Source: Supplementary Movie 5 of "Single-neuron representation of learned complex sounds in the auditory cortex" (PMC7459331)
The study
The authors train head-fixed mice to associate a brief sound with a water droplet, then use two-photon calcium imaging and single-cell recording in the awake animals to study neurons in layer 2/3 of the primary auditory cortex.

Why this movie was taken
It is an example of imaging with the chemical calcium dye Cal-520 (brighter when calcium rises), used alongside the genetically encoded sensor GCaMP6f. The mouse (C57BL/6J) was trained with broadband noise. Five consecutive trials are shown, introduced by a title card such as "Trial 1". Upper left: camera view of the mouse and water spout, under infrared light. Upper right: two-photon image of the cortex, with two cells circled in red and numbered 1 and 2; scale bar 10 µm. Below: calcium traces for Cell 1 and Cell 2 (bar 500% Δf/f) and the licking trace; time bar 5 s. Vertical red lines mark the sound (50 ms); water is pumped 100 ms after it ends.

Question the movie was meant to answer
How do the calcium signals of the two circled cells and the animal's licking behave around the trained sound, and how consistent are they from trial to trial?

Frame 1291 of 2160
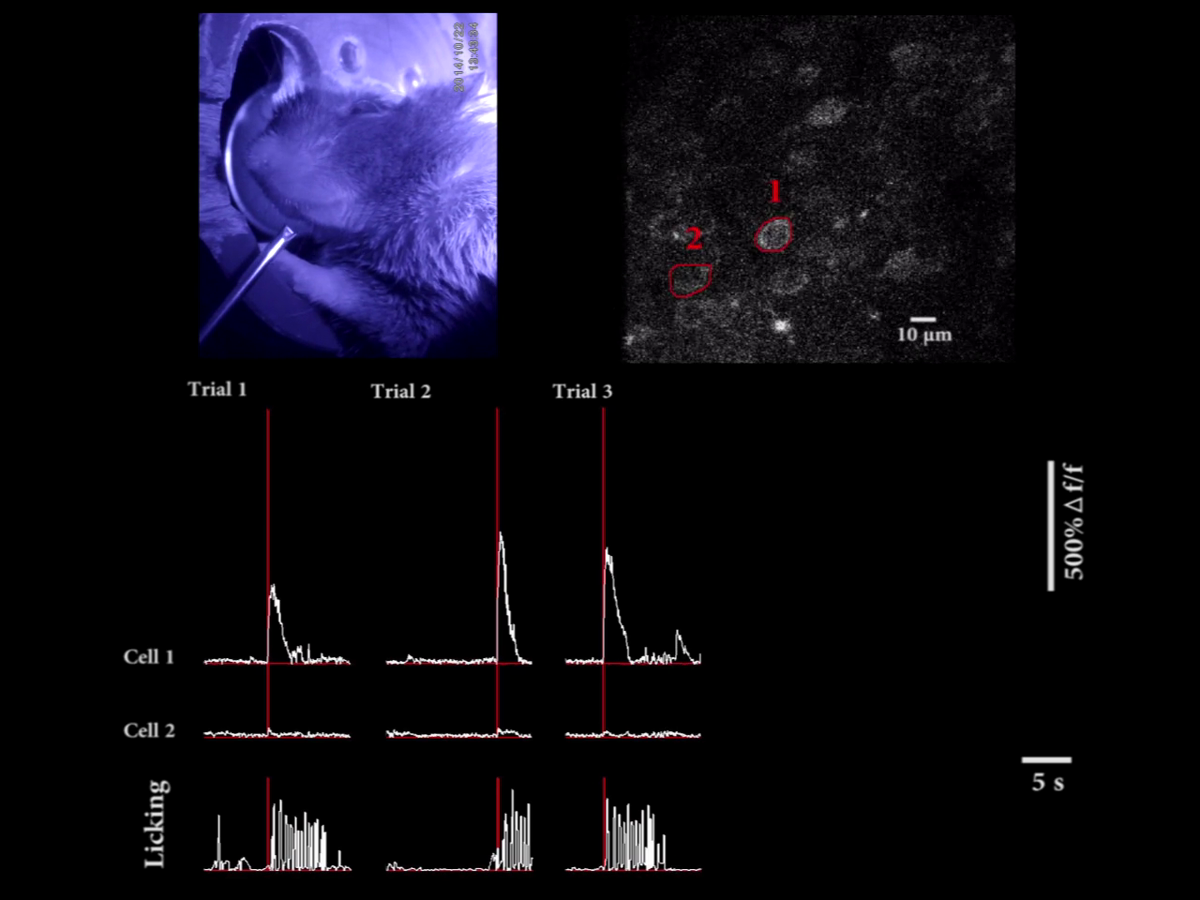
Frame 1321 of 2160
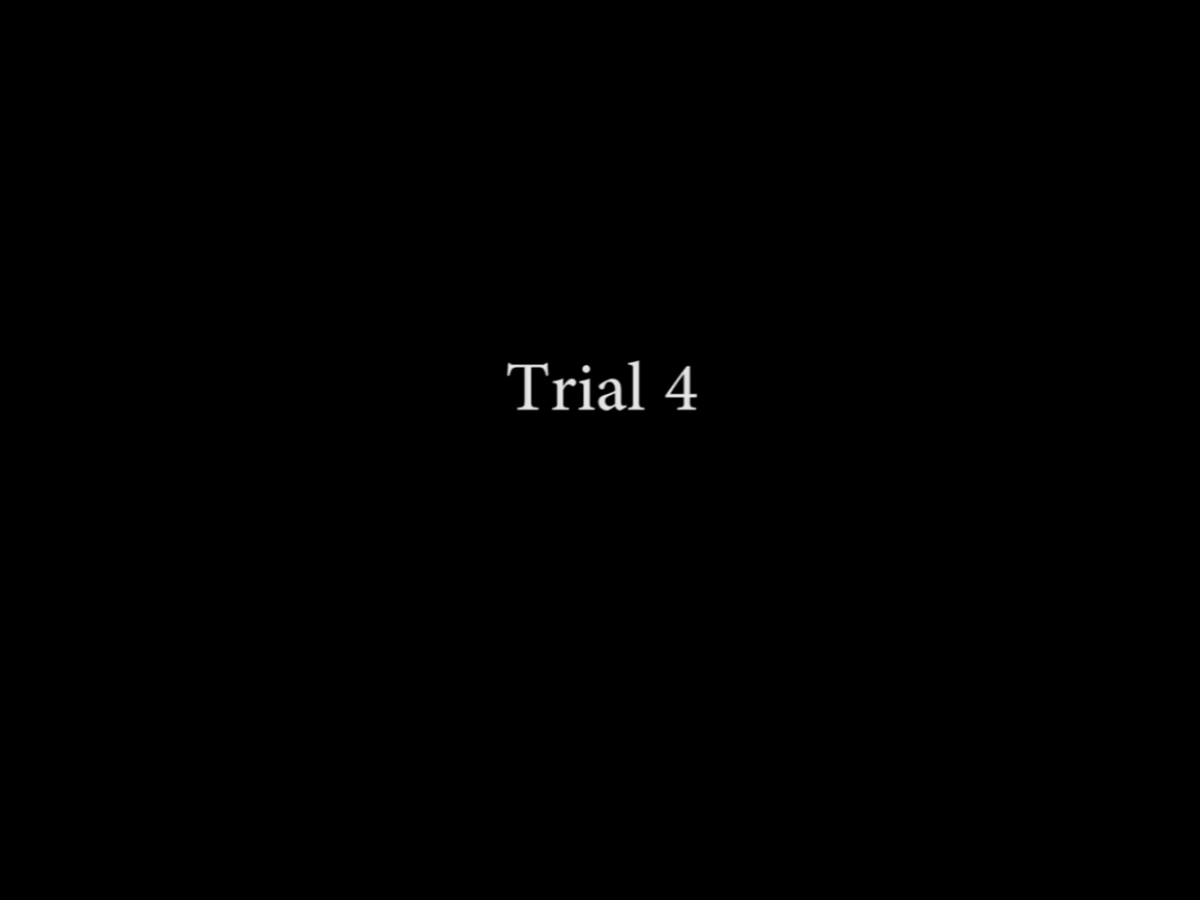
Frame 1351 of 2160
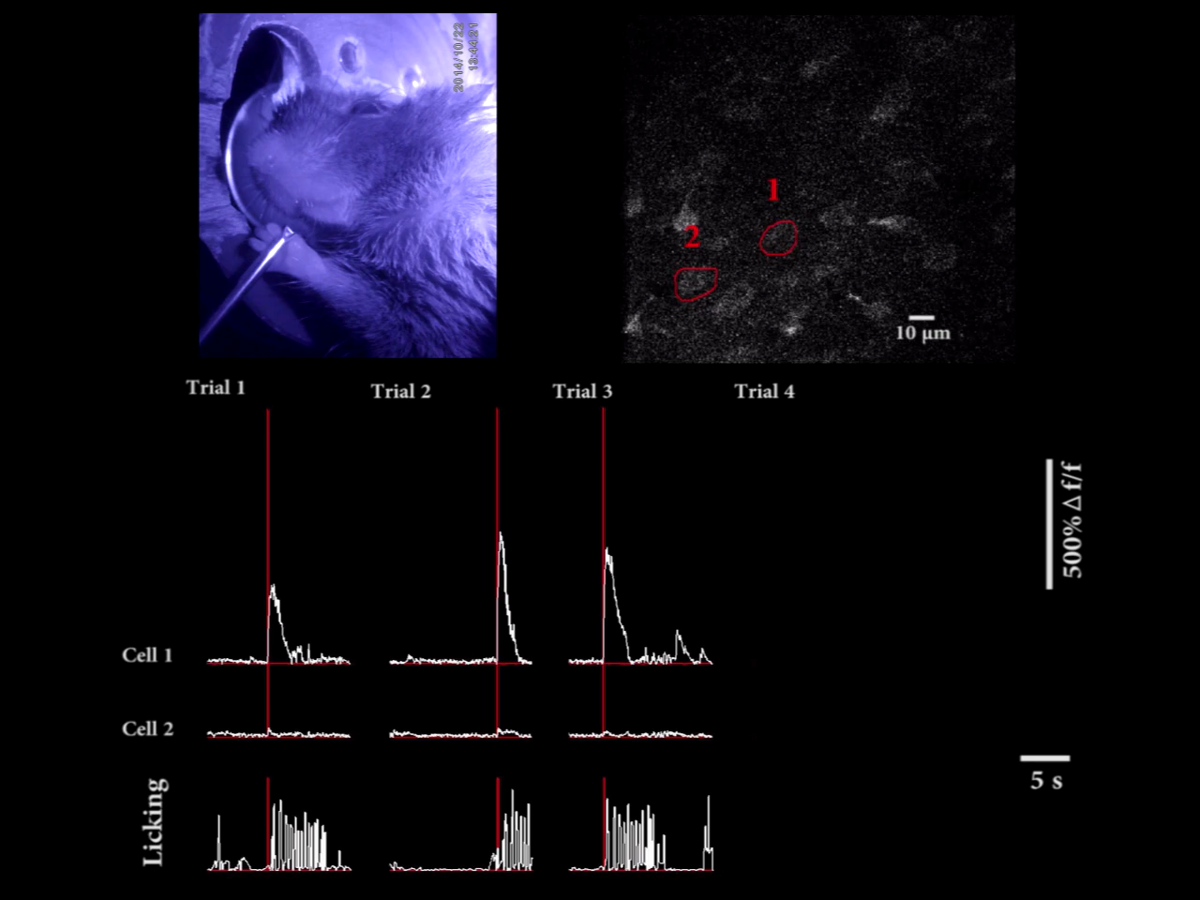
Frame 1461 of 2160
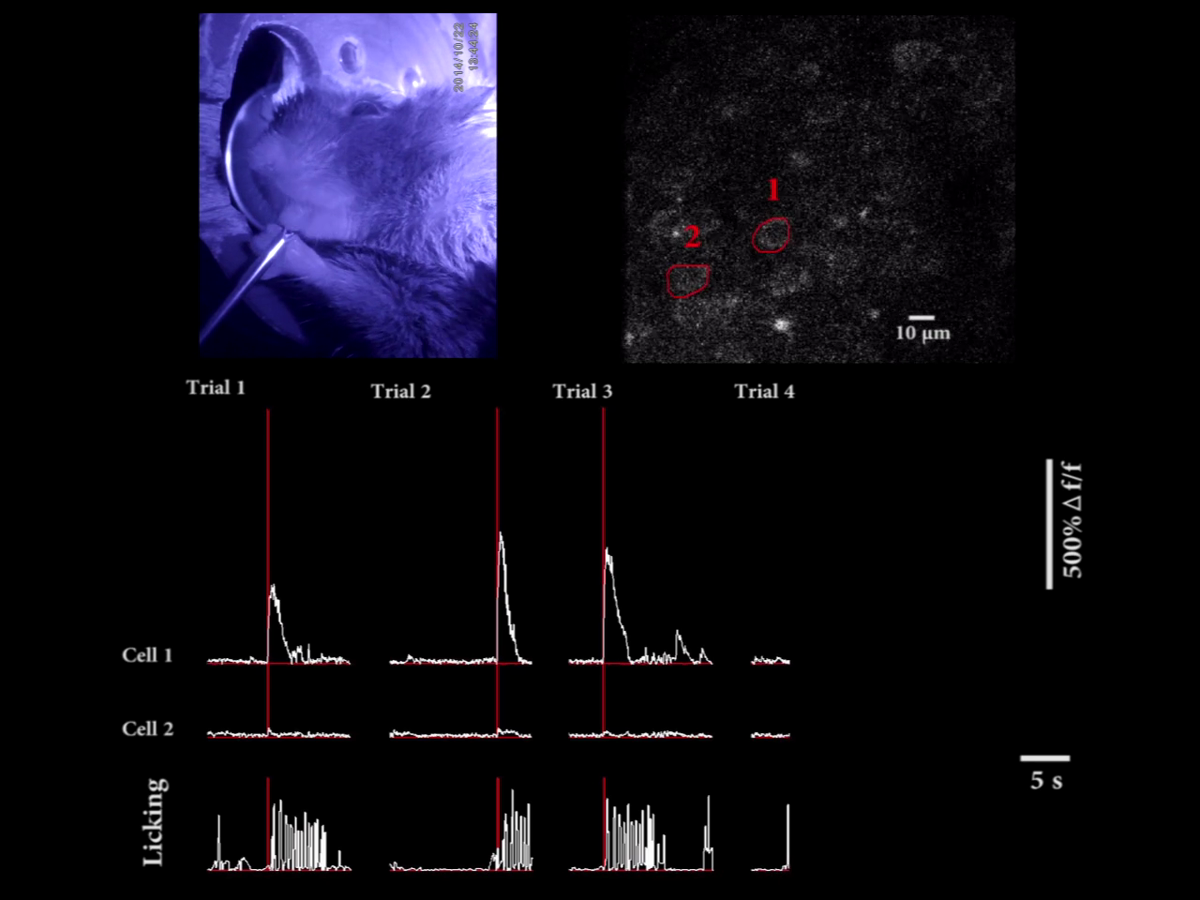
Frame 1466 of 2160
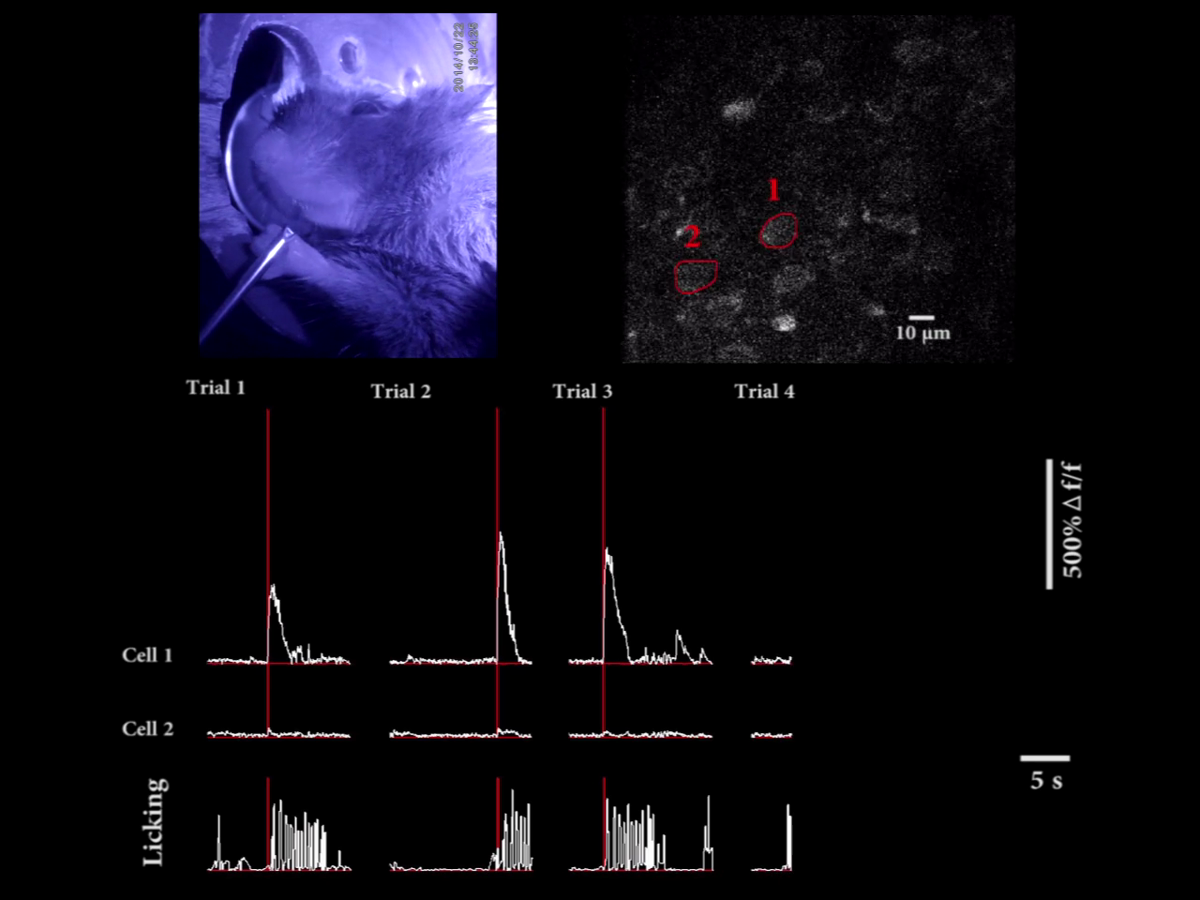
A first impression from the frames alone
Cell 1 and its neighbour brighten together without sound or licking. Seen: more than 7 s after the noise and over a second after the last large lick, Cell 1 jumps to about 115–130% Δf/f. The neighbour rises abruptly with it and the neuropil lifts slightly, after the tissue has returned to its usual plane. Known: awake layer 2/3 shows spontaneous population events. Inference: this could be a reactivation of the cue-responsive group soon after reward, or ordinary network activity that happens to include both cells. It is the clearest uncued event of Cell 1 in five trials, and it follows a rewarded trial.

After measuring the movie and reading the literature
A sound-trained neuron also fires without the sound
In one of five trials, seconds after a rewarded sound and with no sound marked and no licking, the trained-sound neuron and one neighbour light up together, which fits the occasional spontaneous bursts already reported for such cells, although a link to the reward cannot be tested here.

Two tests the reward idea needs could not be run: there is no naive or unrewarded control, and four of five trials have almost no in-plane time after licking. So what follows concerns one cell in one mouse.

The event is real. Late in Trial 3, Cell 1 and the soma below it brighten together between frames 1221 and 1225 and fade over about 1.5 s. The tissue had returned to the imaged plane before onset and stayed there. No speaker icon is shown and the lick trace is flat. It comes 7.4 s after the noise by the time bar, 6.5 s by the camera clock. The first reader missed that the mouse moves until onset and then goes still. Stillness alone is not enough: only 1 of 5 in-plane movement offsets carries a Cell 1 event.

Reactivation of the cue-responsive group is not shown. Partners change: the neighbour joins Cell 1 once, two other cells join it about two seconds later, and in Trial 5 those two and the neighbour are active without it, before the sound. Two other cells that responded to the Trial 3 sound hardly join. Several measurements point the other way. The neighbour does respond to all five sounds; 20 of 57 somata rise somewhat, as at the sound; and both Cell 1 events lie in one post-reward window, with none in about 26 s of in-plane time before sounds. That last contrast rests on a window chosen after the fact.

Movie 6 offers a second cell. In 6 of 30 clips a chord-2 cell jumps late, five times after pure tones and once after chord 1, never in the three chord-2 clips. Whether those tones were unrewarded is inference. Fig. 6b plots similar late bumps. Movie 4's eight short clips show none of that size.

The nearest paper, from the same group, recorded spontaneous bursts in this cell class at 0.025 per second, upper quartile 0.0775, with about half the spikes of cued bursts. Two Cell 1 events in about 28 s fit that range, on the high side of the median. Awake auditory cortex also has ongoing population events whose assemblies differ from evoked ones.

I conclude, at about 80%, that this is an ordinary uncued burst within ongoing activity, already known as a kind. 'Spontaneous' is inferred, since a faint external sound or a post-lick state change is not excluded. Only the timing after reward would be new, and it is untested.

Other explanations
1. Post-reward reactivation of the cue-responsive group, about 7%. For: points a and b above; correlation of the 1225 pattern with the five sound patterns (56 somata, Cell 1 excluded) 0.23, 0.06, -0.01, 0.24, 0.32. Against: -0.01 for the same trial's sound; sound patterns among themselves -0.24 to 0.78, so the test is weak. Gg (+93%) and E (+57%) responded to that sound but reach 1% and 17% at the event; A and B, partners of the second event, peak at only 8-59% after sounds. Five of 6 Movie 6 events follow non-trained tones. Not testable: in-plane time more than 2 s after the sound is 0.3, 0, 4.5, 0.2 and 0 s in the five trials.
2. End of movement as trigger, about 10%. For: the event starts as movement stops. Against: of 5 separable in-plane movement offsets (161, 189, 1229, 1485, 1565) only 1 has a Cell 1 jump; the other four are 0.12 or less, and these are weaker, non-post-lick offsets. The second event begins in stillness. So movement offset is not sufficient; a post-lick state change is untested.
3. Unmarked or external sound, about 2%: no icon, no lick; a faint room sound cannot be excluded. Clips are not contiguous (sounds about 29-60 s apart for Trials 2-5, against a stated 5-10 s interval), so stimuli between clips are unknown.
4. Focus or motion artefact, below 1%: plane match stable from before onset, smooth decay.

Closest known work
PMC10703882 (opened), nearest. Same group, 2023: spontaneous bursts of holistic bursting cells in layer 2/3 of trained mice, 60 events in 14 cells, 0.025 Hz, 4 spikes against 8 cued. Same: cell class, area, training type. Left as new here: only the one-case timing after reward and the co-active neighbour; neither is tested.
PMC9534770 (opened): awake auditory cortex layer 2/3 has ongoing population events at 0.42 Hz with assemblies distinct from sound-evoked ones. Differs: large GCaMP6s populations.
PMC7459331 (source, opened): plots uncued events, not discussed in the passages read.
PMC7900186 (abstract only): visual cue cells reactivated in sleep after fear conditioning.
PMC13326863 (abstract only): whisking with body twitches and auditory cortex activity.

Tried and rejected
Focus/plane return (rejected). Missed cue (icon check). Neuropil bleed into the neighbour (rejected: filled soma, 140% against 22%). Movement offset as sufficient cause (1 of 5). Shuffle for a chance partner at 1225 gave 0.076, which goes against chance co-firing, but it is not valid evidence: the detector needs in-plane frames before onset, so it misses the 1225 event and undercounts events. My first Movie 6 count (5 of 30, global baseline) was unreliable: it missed the 21 kHz clip because of baseline shifts; replaced by 6 of 30 with clip-local baselines. First registration script failed. Searches for post-reward reactivation in auditory cortex gave no direct match.

